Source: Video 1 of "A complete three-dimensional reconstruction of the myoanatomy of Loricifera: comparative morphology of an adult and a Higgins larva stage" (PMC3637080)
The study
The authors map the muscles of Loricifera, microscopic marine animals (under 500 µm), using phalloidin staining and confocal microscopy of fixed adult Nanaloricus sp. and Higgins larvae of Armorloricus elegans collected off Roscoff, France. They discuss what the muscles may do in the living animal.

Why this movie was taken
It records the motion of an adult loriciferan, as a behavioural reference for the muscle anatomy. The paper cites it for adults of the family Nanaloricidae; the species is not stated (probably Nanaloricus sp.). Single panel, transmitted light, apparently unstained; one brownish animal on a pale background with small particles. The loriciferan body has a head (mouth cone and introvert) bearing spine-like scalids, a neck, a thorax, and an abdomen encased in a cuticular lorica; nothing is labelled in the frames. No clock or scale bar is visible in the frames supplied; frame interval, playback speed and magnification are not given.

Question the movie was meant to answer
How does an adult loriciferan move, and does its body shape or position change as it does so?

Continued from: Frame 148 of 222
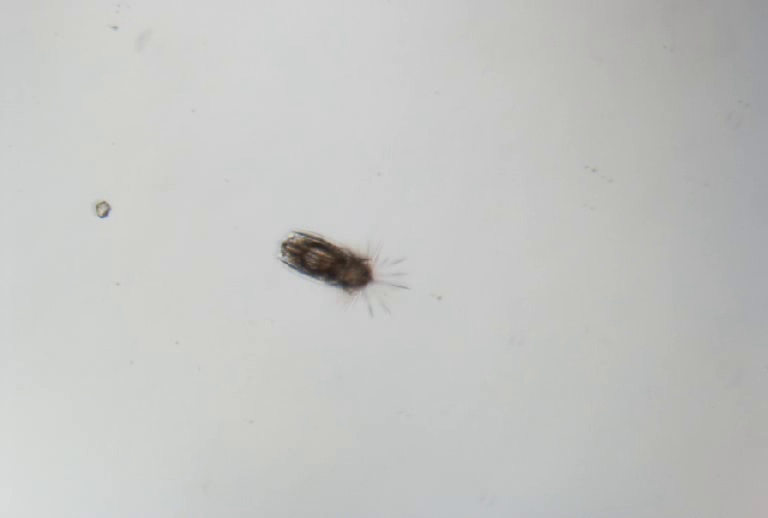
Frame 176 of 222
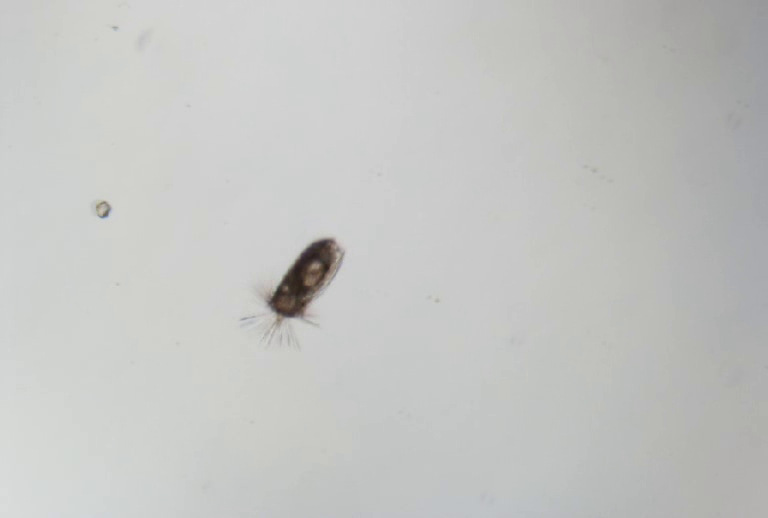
The loriciferan has switched from single strokes with long rests to a rapid series, and uses it mainly to turn. Its scalids fold into a forward bundle at frames 151, 156, 160, 164, 168 and 172, about one closure every four frames, and reopen into a wide fan after each. With each closure the armoured rear slips back by roughly a third to a half of a trunk length, and reopening regains most or all of it. The pairing of recoil with closing and advance with opening is now seen repeatedly, though at frames 152 and 173 the animal is already moving forward before the bundle has fully spread.

Because recoil cancels much of each advance, six strokes carry the animal less than a third of a trunk length overall. Its heading changes far more: it swings by nearly 130 degrees by frame 167, then the last two strokes turn it back by about 20. Unequal scalid pushes on the two sides probably do this, since the stiff lorica does not visibly bend.

Between strokes the animal also creeps backward with its fan spread, as at frames 174 to 176, perhaps because the scalids are already swinging slowly forward. The oval organ reappears and moves off-centre, suggesting roll. The nervous system has probably raised its stroke rate, although the true timing is unknown.

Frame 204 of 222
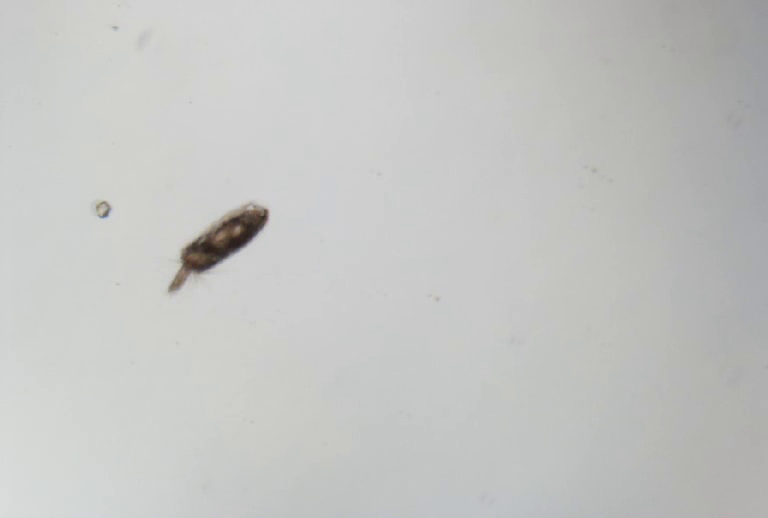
The loriciferan circles on a rapid run of strokes: it swings its head round nearly a full turn, always the same way, yet ends only about one body length from its start. The scalids bundle at frames 178, 182, 186, 190, 194, 197, 201 and 204, about one closure every four frames, and each of the first seven is followed by a reopened fan, a forward surge and a further turn. The first stroke turns it by under 10 degrees; the next ones swing it by 35 to 55 degrees each, and the last ones by less.

From frame 190 on, the closed scalids, perhaps with the mouth cone, form a tapered bundle angled toward the inside of the turn. The most sharply angled bundle, over 50 degrees off the body axis at frame 194, precedes a swing of about 50 degrees, and the less angled ones at 197 and 201 precede smaller turns. Muscles on one side of the introvert or neck probably contract more strongly, steering the animal without trunk bending. But the bundles at 182 and 186 look almost straight and are still followed by large turns, so uneven scalid opening, or an angle hidden by the viewing direction, must also contribute.

The lorica stays straight, while its narrower outline and rearranged internal organs from frame 187 show that the body has rolled onto another side.

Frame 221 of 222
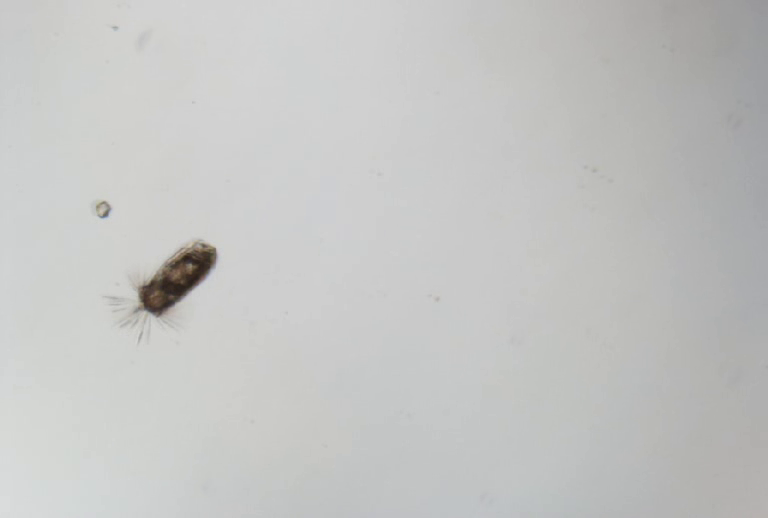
The loriciferan reopens its scalid fan, makes one strong stroke forward, and goes back to rest. In the single frame step to 205 the tapered bundle becomes a broad fan of long spines and the armoured rear advances by nearly two-thirds of the trunk length, almost straight along the body axis, past stationary particles. This is among the clearest pairings of opening with thrust, probably powered by scalid-base muscles sweeping the spines outward and rearward.

The body turns by only about 5 degrees, toward the side where the bundle pointed. That bundle was the least angled of the recent ones, so a small turn is what one-sided head muscle action would predict, though one small turn is weak evidence.

From frame 207 to 221 the animal keeps its place and the fan stays open, so the rapid circling has stopped and the pause-and-stroke pattern returns.

The trunk is about as long as before the stroke. Across the movie, the head and scalids change shape while the stiff lorica is carried along, without clear bending or stretching.

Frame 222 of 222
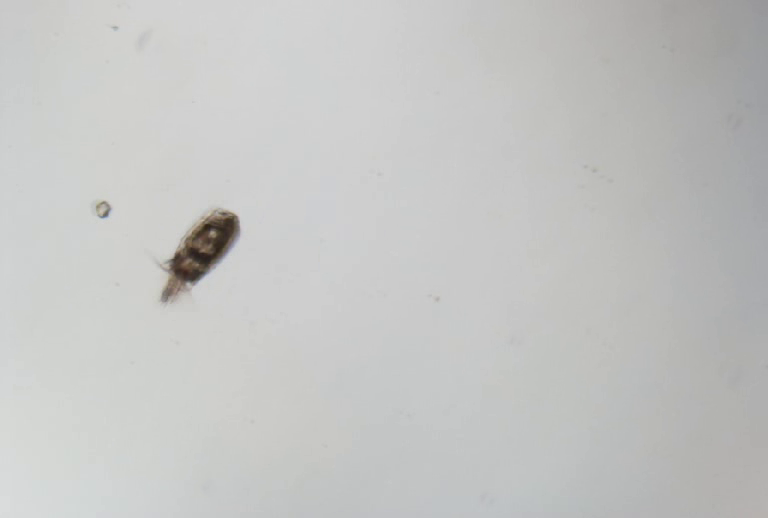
The loriciferan ends its rest by folding its scalids forward, and the whole animal recoils. In one frame step the broad fan collapses into a tapered bundle, perhaps including the mouth cone, while the armoured rear slips back about 40% of a trunk length past stationary particles, almost along the body axis. This is one of the clearest backslips in the movie and strongly supports closing as the recovery stroke, though closures vary, since some earlier ones showed no recoil.

The previous opening gained about two-thirds of a trunk length, so closing cancels more than half of it. The remaining quarter or so probably comes from the spines folding more compactly on recovery than on the power stroke, or from substrate contact.

The rounded head gives way to a narrower front, suggesting partial introvert retraction, while a few curved appendages still project sideways and may be a separate scalid group. The lorica keeps its outline and turns by only a few degrees, so head muscles drive the recoil without visible trunk bending.

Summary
This adult loriciferan travels by working its head while a stiff lorica rides behind. Muscles at the scalid bases probably swing the spines, introvert retractors probably help close the head, and body-fluid pressure probably re-everts it; none of these is visible here. Closing folds the scalids into a forward bundle and usually pushes the animal back (frames 30, 89, 119, 145, 160, 222). Opening usually accompanies advance (frames 31, 70, 120, 158, 205), although the surge sometimes begins while the long scalids are still bundled (frames 90, 146, 152). A spread fan held still gives almost no travel (frames 92–118, 207–221).

The animal first advanced in single strokes, with closures near frames 10, 30, 49, 69, 83 and 89, and flipped over to reverse its heading between frames 83 and 88. It rested until frame 118, made small strokes at 119–120 and 136–137 and a full one at 145–147, then stroked about once every four frames from 151 to 204. That run first turned it by about 130 degrees one way and part-way back, then carried it round nearly a full circle (176–204). A strong stroke at frame 205, a rest and a recoil at frame 222 followed. Times are frame numbers only; real rates are unknown.

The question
The movie answers this partly. The animal moves head first in abrupt strokes, either singly with long rests or in rapid runs, and its position clearly changes: it ends about two body lengths from its start, after much turning. Its head changes shape as scalids bundle and spread and the introvert perhaps partly withdraws (frames 30–31, 145–147, 221–222). The lorica shows no clear bending or stretching; most changes in visible length fit tilt or roll (frames 70–91). The movie cannot identify the muscles, measure speed, separate swimming from pushing on substrate, or resolve whole strokes, because many changes take one frame step.

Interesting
1. Closing can cancel over half the preceding advance (nearly two-thirds of a trunk length gained at frame 205, 40% lost at 222), so the rapid run turns the animal far more than it moves it. Folding the spines compactly on recovery could preserve the net gain. I am confident of the recoil, less so of the mechanism, since some thrust starts before the long scalids spread. High-speed video with tracer particles, in open water and on a surface, could test it.

2. In all five closures from frame 190 to 204 the bundle angles toward the inside of the turn, and the more sharply angled bundles precede the larger turns. One-sided head or neck contraction could steer the rigid animal. Confidence is moderate: there are only five cases, and the nearly straight bundles at 182 and 186 also preceded large turns. Tracking bundle angle in two views over many strokes would test it.

3. The animal changes from closures 6 to 30 frames apart to a sustained run of 14 closures about four frames apart, then stops again. Its nervous system may switch between a resting or cruising mode and a turning mode, perhaps in response to contact or light. Confidence is fairly high for the change in spacing if the frames are evenly timed, low for its cause. Long time-stamped recordings under steady and changed illumination, with and without touch, would test it.

